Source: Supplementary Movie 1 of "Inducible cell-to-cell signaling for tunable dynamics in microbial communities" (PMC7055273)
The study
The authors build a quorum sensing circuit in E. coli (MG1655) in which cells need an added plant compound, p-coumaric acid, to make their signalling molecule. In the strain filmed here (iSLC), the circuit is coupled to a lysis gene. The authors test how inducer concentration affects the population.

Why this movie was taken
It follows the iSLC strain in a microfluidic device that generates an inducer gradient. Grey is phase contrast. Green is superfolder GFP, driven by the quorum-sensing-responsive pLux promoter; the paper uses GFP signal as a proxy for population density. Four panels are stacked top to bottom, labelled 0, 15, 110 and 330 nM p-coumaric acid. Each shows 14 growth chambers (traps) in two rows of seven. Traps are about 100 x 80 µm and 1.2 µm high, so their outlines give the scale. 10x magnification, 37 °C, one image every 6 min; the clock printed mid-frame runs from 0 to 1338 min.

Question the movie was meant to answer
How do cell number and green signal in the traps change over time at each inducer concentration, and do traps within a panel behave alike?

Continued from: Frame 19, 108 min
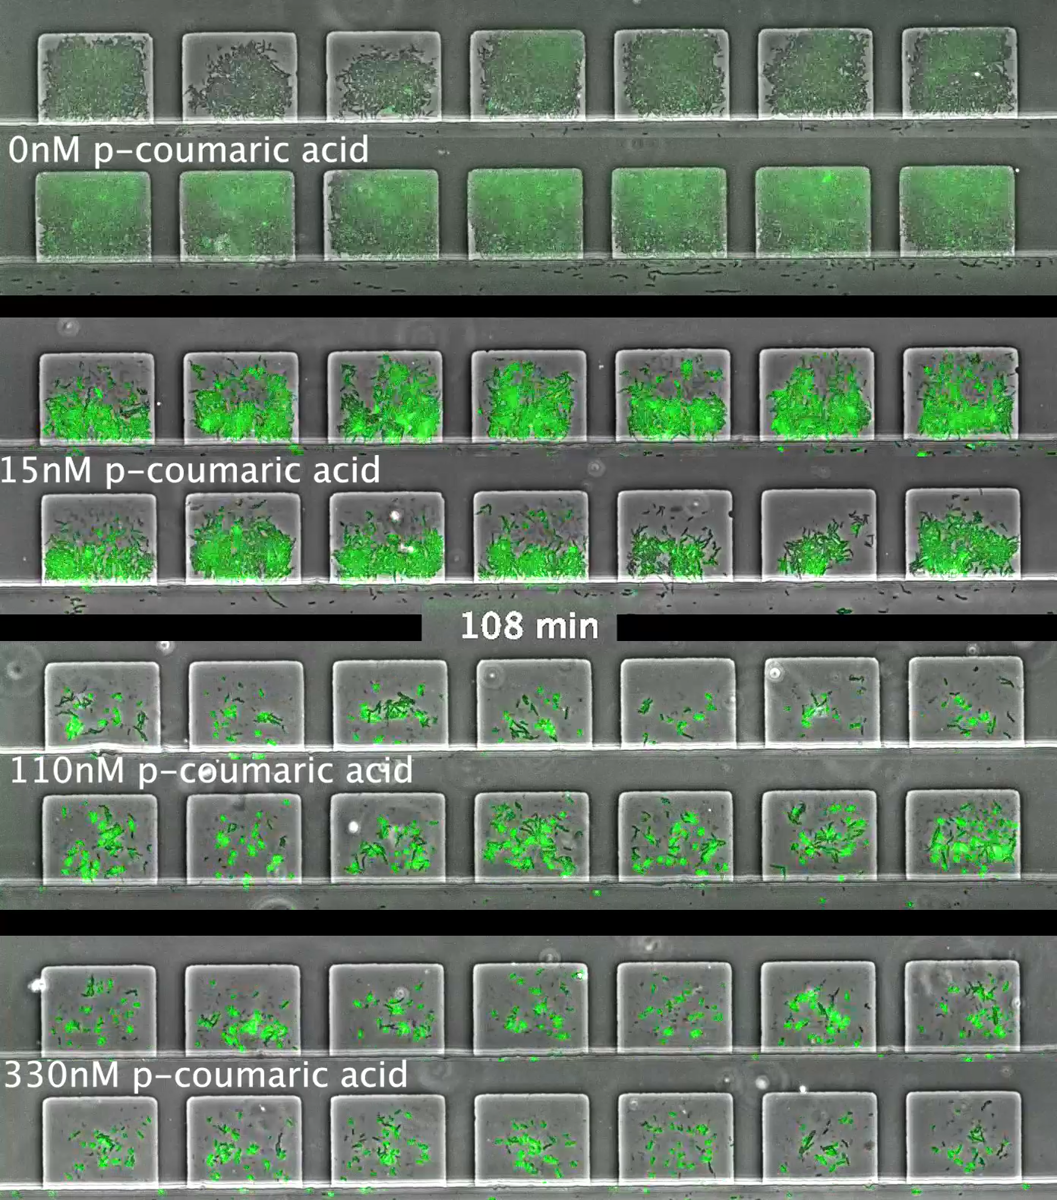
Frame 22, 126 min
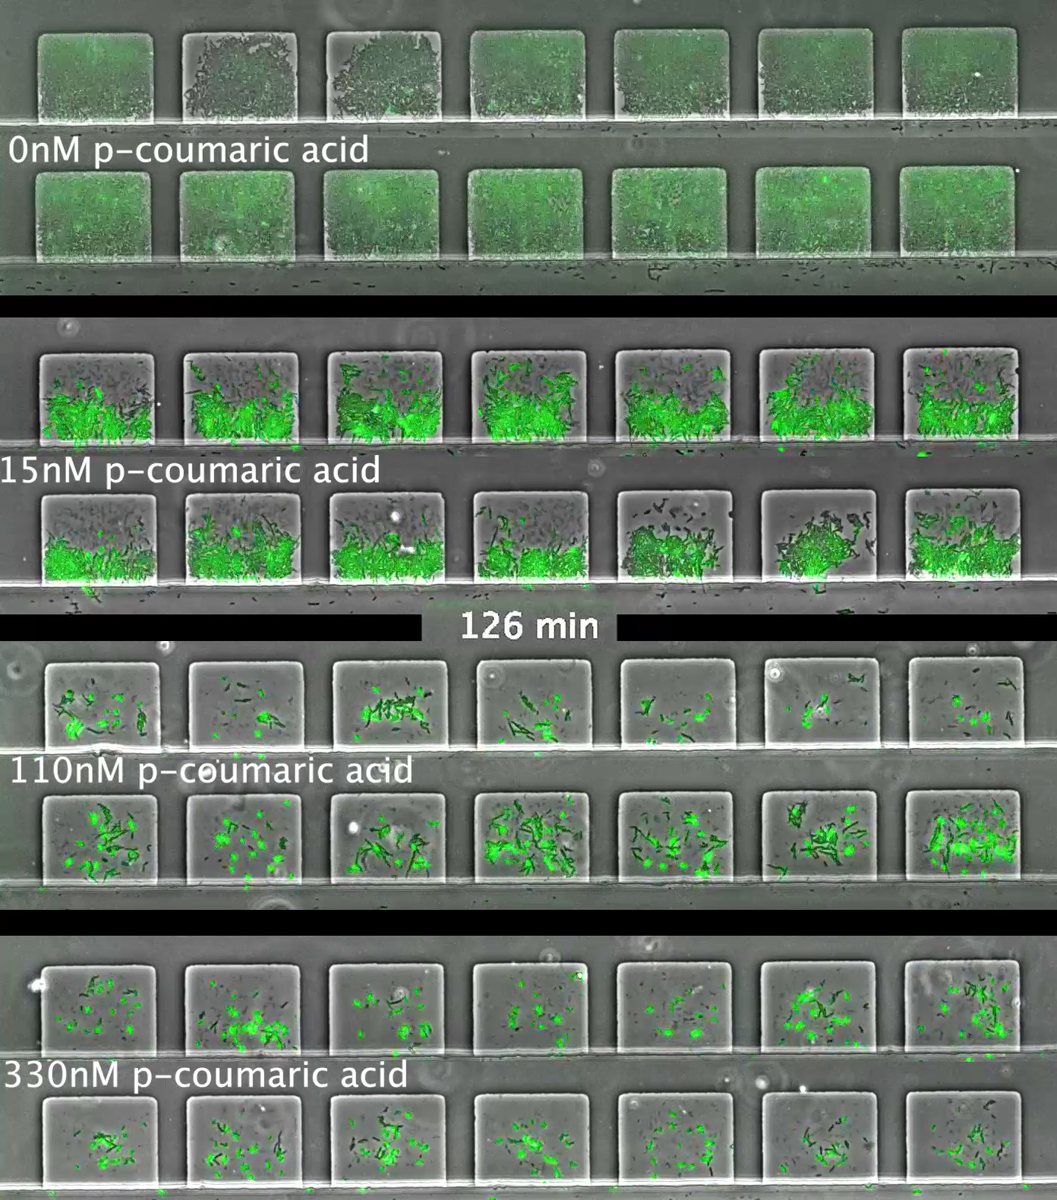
At 15 nM, lysis is settling into a spatial pattern rather than emptying whole traps. The deep halves keep clearing, leaving faint grey remnants that are probably ghosts of burst cells, while dense sfGFP-bright bands persist beside the channel. Growth there probably offsets killing, helped by fresh medium and by signal escaping into the flow. The sparsest lower traps make a useful contrast: their mounds thicken and crisp, dim rods live in their deep halves. Together with the 0 nM cells that fill theirs, this argues that the deep end is not lethal in itself and that killing depends on signal built up by a crowded population.

At 110 nM, dim rods lengthen and persist in clusters, as in the third upper and sixth lower traps, supporting them as the likelier survivors. Many hazy bright cells merely stay put. Most 330 nM traps thin slowly, with little regrowth. Without inducer, most upper-row traps are now full, and none lyse.

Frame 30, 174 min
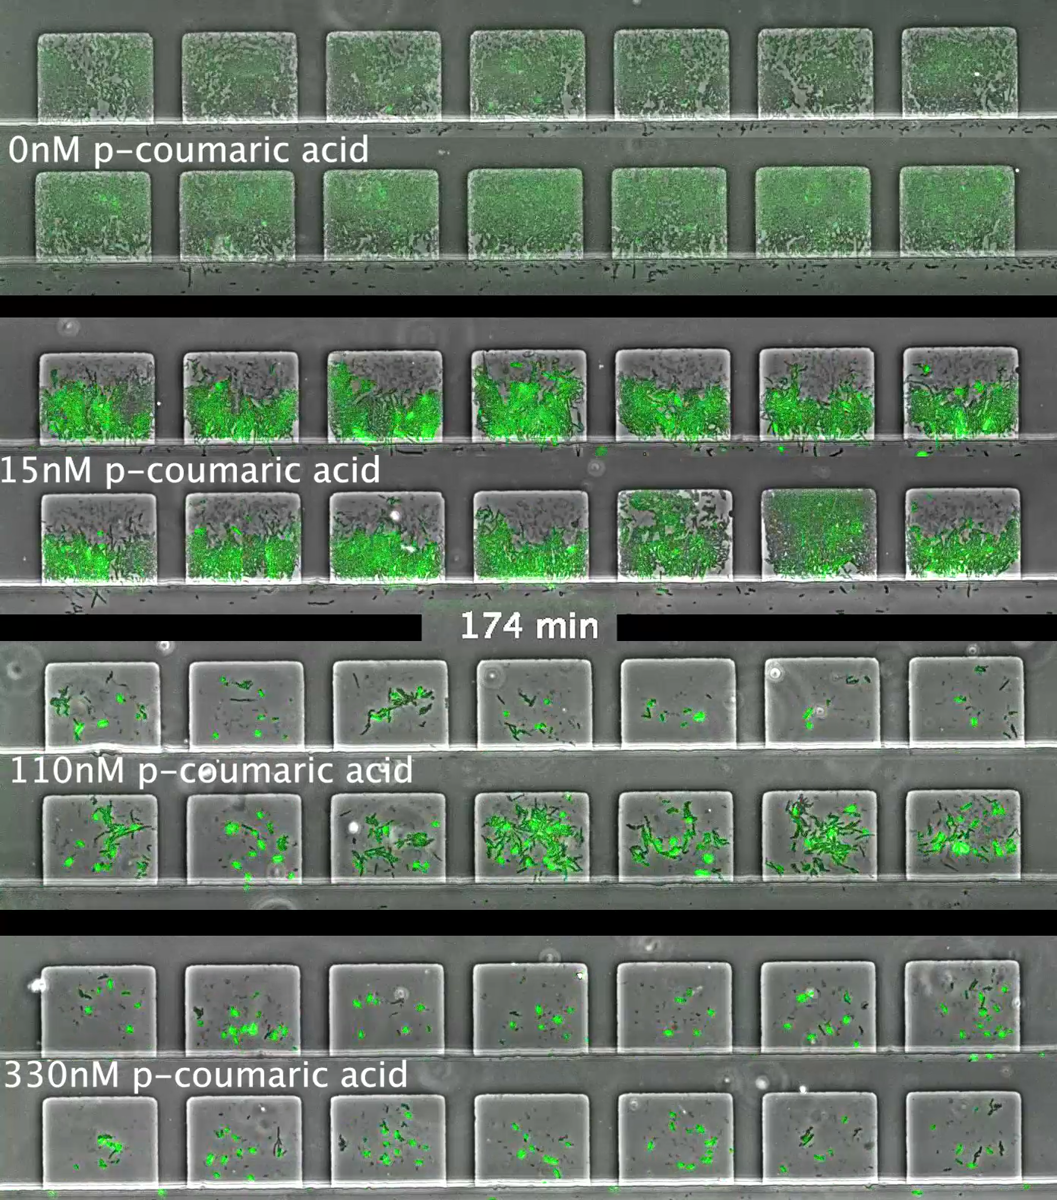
Growth now outpaces killing in some populations but not others, and traps at the same dose diverge. At 15 nM, most populations keep clear deep halves littered with ghosts and a standing sfGFP-bright band by the channel, suggesting division there roughly balances lysis deeper in. The two late-starting lower traps instead spread inward. One fills completely, its cells dimmer than the neighbouring bands, probably because growth dilutes sfGFP faster than pLux replaces it. The other nearly fills, then gaps open at its deep end, perhaps the start of delayed lysis. Crowding alone therefore does not set the moment of killing; signal history probably matters too.

At 110 nM, rods in the fourth and sixth lower traps elongate and form larger clusters, so survivors are regrowing, while sparse upper traps mostly thin out. At 330 nM, rounded bright cells dominate and numbers keep falling.

Without inducer, gaps open in the packed upper row. Cells being pushed or washed out could explain them, but leaky lysis is possible, so "none lyse" is less certain now.

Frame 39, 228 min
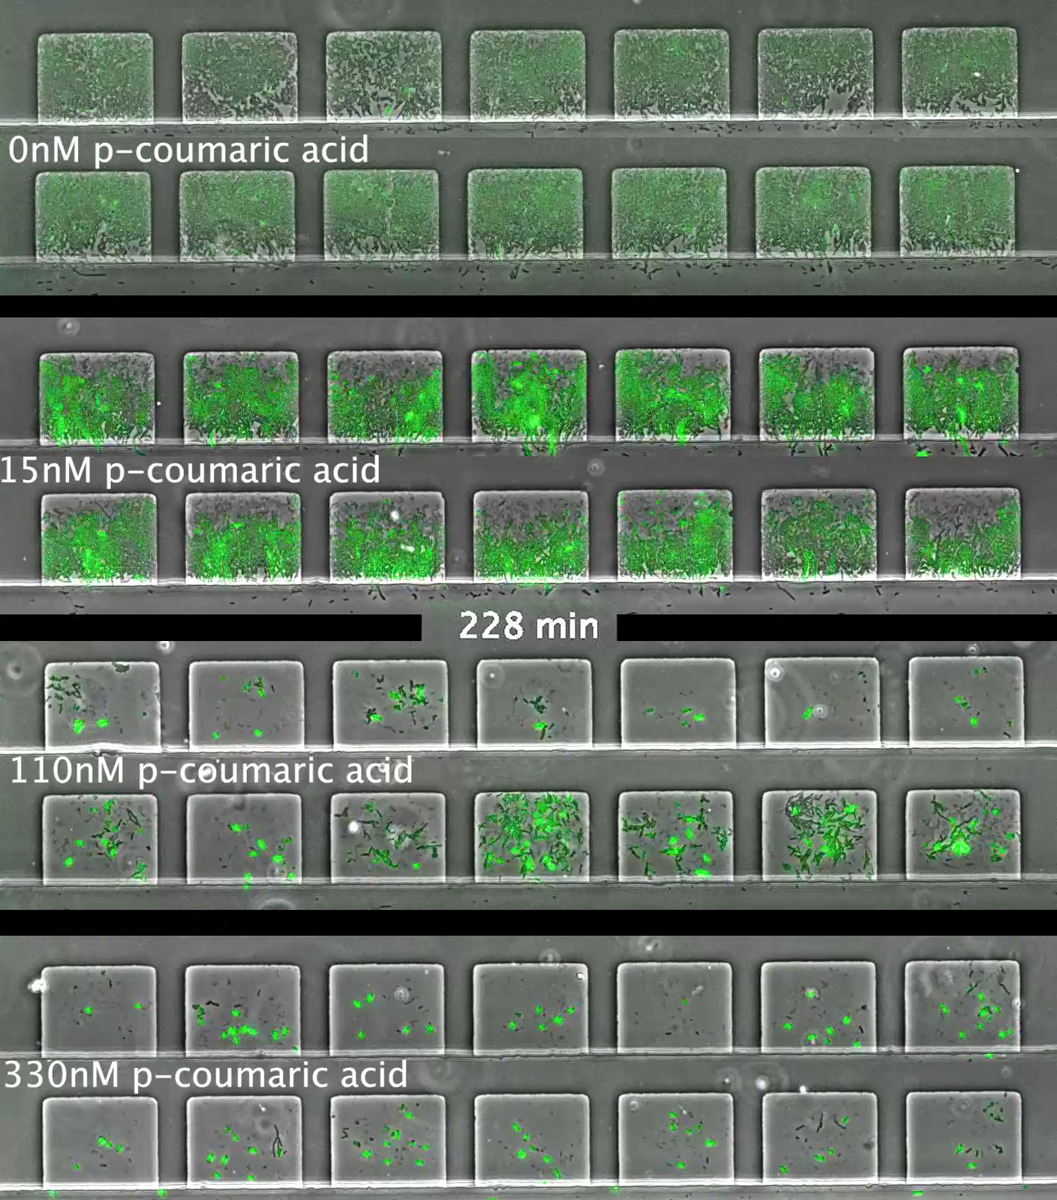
At 15 nM, the traps are converging on a shared state. The two late starters have joined their neighbours: the full, dim sixth lower population has brightened and cleared at its deep end, and the fifth, after briefly closing its gaps, now has hazy bright cells and ghosts there. This supports delayed approach to one threshold rather than escape from the circuit. In most of the other traps, cells push back into the cleared zone nearly in step, so "standing band" was too static. Losing cells there probably lowered local signal, letting growth advance. The common timing could come from their similar starts, or from signal shared between traps.

At 110 nM, regrowth and death overlap. In the fourth lower trap, many dim rods give way to hazy bright clumps with little net expansion, while the sixth lower cluster spreads. Sparse upper traps dwindle. At 330 nM, the fifth upper trap is almost empty, though a few dim rods persist elsewhere.

Without inducer, gaps close in the upper row's deep regions and remain mainly near the channel, favouring cell movement and washout over leaky lysis.

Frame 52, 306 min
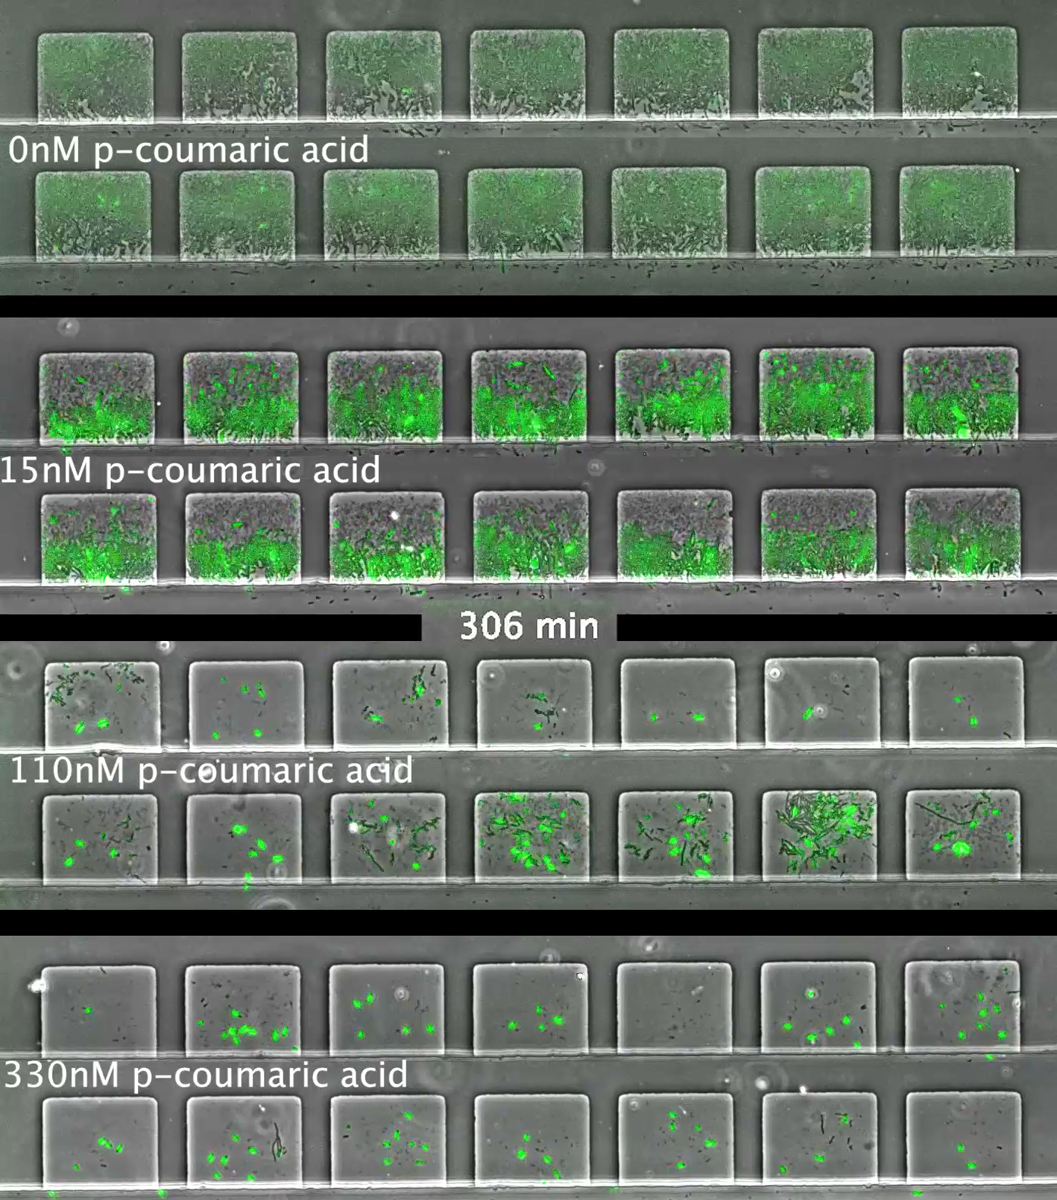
At 15 nM, the cells that had pushed back into the cleared deep zones are dying again, so lysis here recurs rather than happening once. Regrowth crests within about an hour across the panel, at roughly 216 to 270 min and about 140 min after the first crest, and then most upper-row populations and the first lower one retreat to sfGFP-bright bands by the channel, leaving ghosts behind. The sixth lower population also has lost its deep half. Regrowth probably rebuilds signal until the deepest cells cross threshold again. The sixth upper trap turns last and still keeps more deep cells, so the rounds are beginning to spread.

At 110 nM, the fourth lower population thins, while dim survivors in the sixth lengthen and a long filament appears in the seventh. If the lysis gene is φX174 E, sublethal wall damage may block division.

At 330 nM, many dim rods vanish and bright bodies become fewer, but those that remain barely move or change. These are probably dead or arrested cells retaining stable sfGFP, making it a poor proxy for living density here. Without inducer, traps stay full and dim.

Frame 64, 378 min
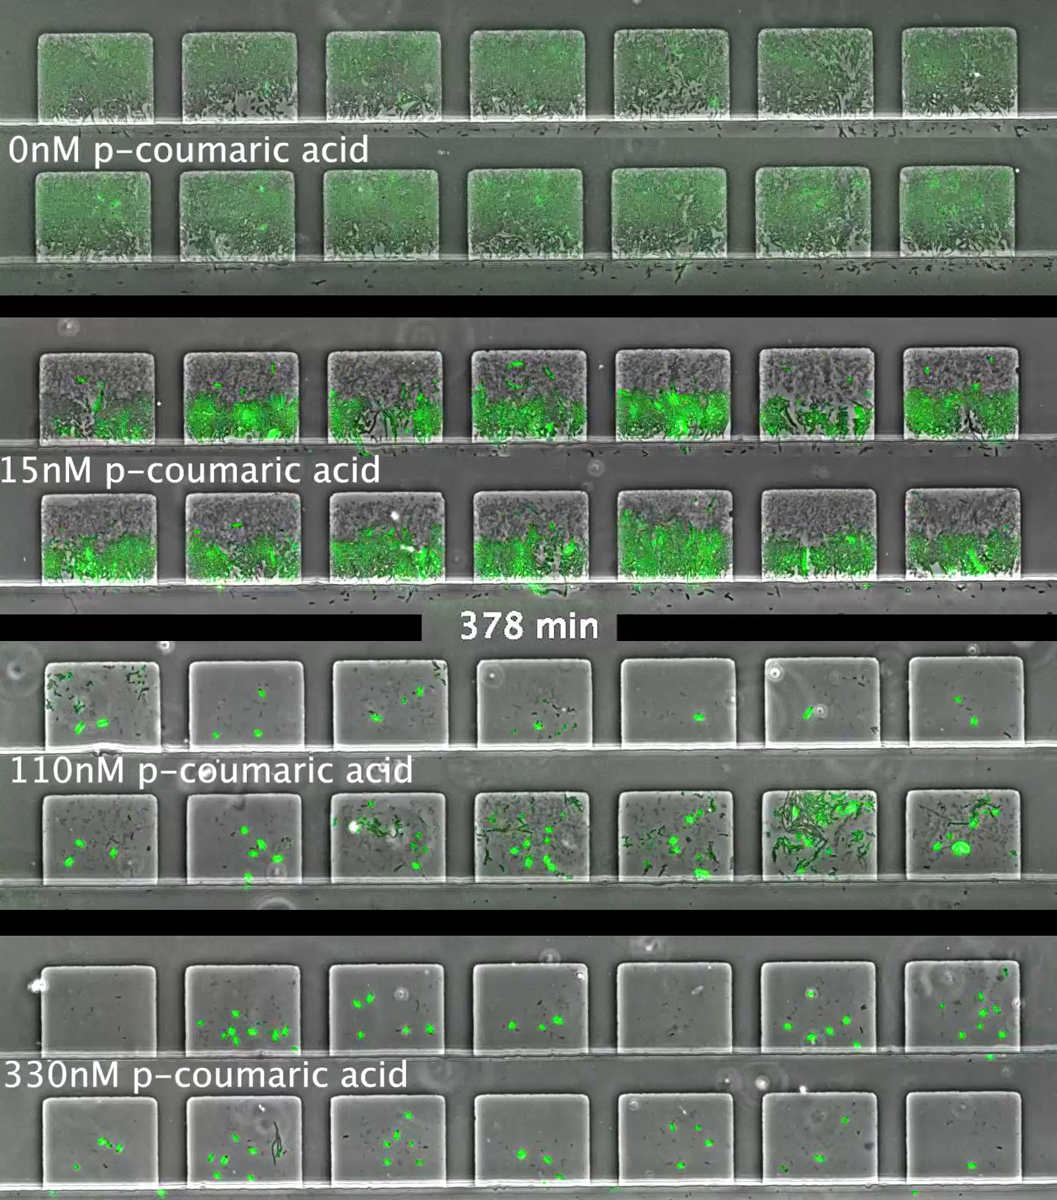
The 15 nM populations keep cycling between killing and regrowth, but neighbours that went through the first two rounds nearly together are now drifting into different phases. The sixth upper trap, which had kept the most deep cells, loses them and then even its channel-side band breaks up, leaving dimmer, elongated rods among gaps. Its larger population probably built up more signal, so the collapse reached further; growth may then dilute sfGFP in survivors as signal washes out. The first upper band also dims and opens, while the fifth upper packs into a bright band and the fifth lower spreads back toward its deep end. Any signal passing between traps does not hold them in step, and a shared start probably explains much of their early agreement.

At 110 nM, the fourth lower population loses many bright clumps, while rods in the sixth remain a dense tangle. The seventh's long filament is no longer recognisable; it may have divided or lysed. At 330 nM, rounded bright bodies mostly persist unchanged, with no population recovery. Without inducer, traps stay largely full and dim, with shifting gaps.

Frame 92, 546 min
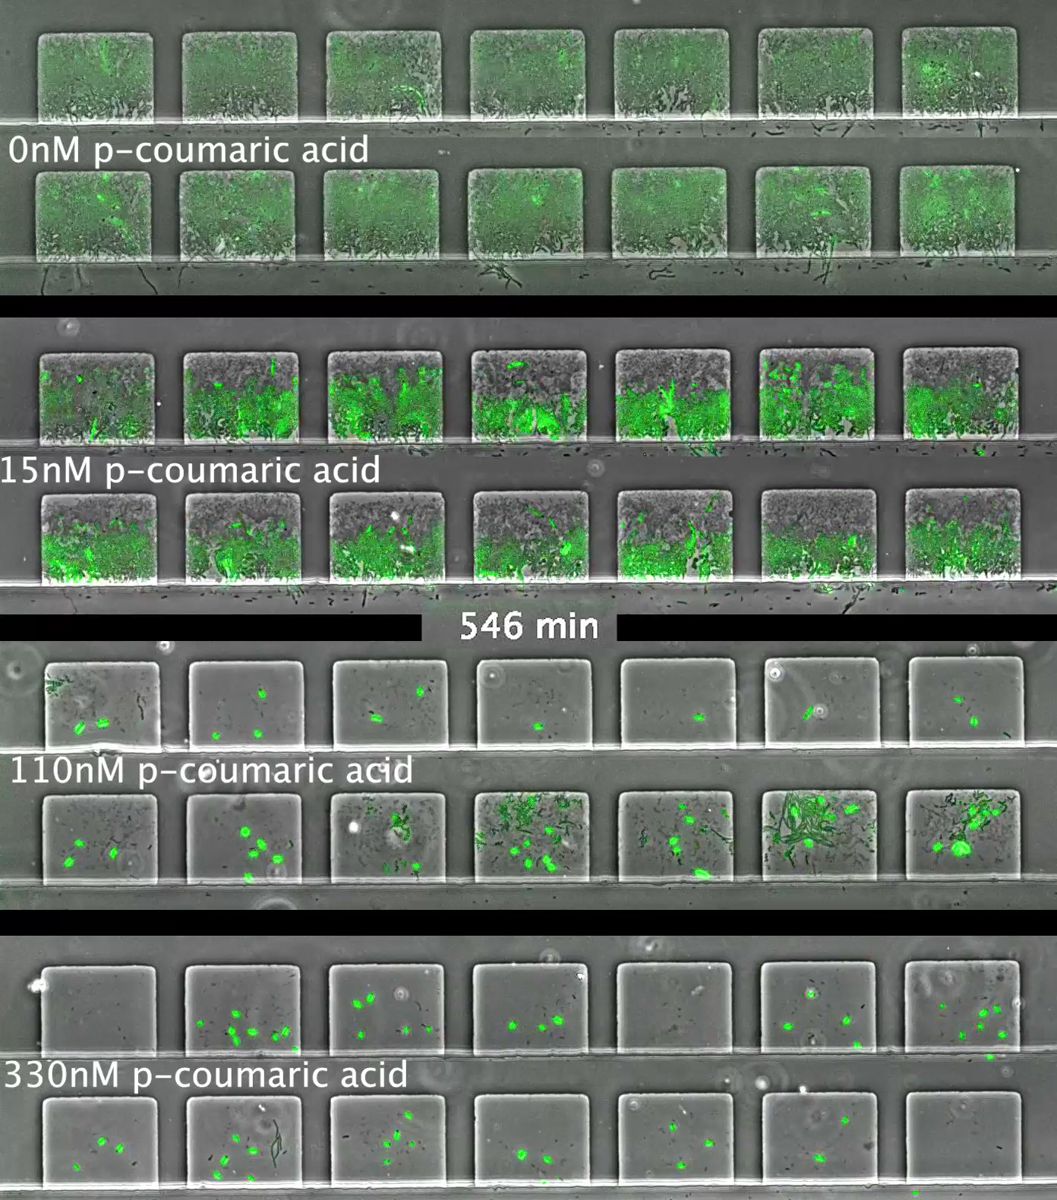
At 15 nM, the sixth upper population completes a full turn of the circuit, the clearest cycle so far. The elongated, dim rods left by its collapse divide and refill the channel side, then most of the trap, by about 516 min. The deep half then breaks into gaps and hazy, sfGFP-bright patches by 546 min. From one crest of deep growth to the next takes about 250 min, probably the time survivors need to rebuild signal and lysis protein, and much longer than the roughly 140 min between this panel's first two crests. The fourth upper population expands and retreats, while the first is only now spreading inward as a dim layer, so phases still differ.

At 110 nM, survivors in the fourth lower trap build a new deep cluster, but rods in the third and fifth dwindle. With so few founders, recovery probably depends on chance.

At 330 nM, bright bodies only persist or vanish. A filament in the second lower trap keeps its shape throughout, suggesting arrest or death rather than regrowth.

Without inducer, traps stay full and dim, but long filaments hang in the channel; stress or leaky lysis-gene expression could explain them.

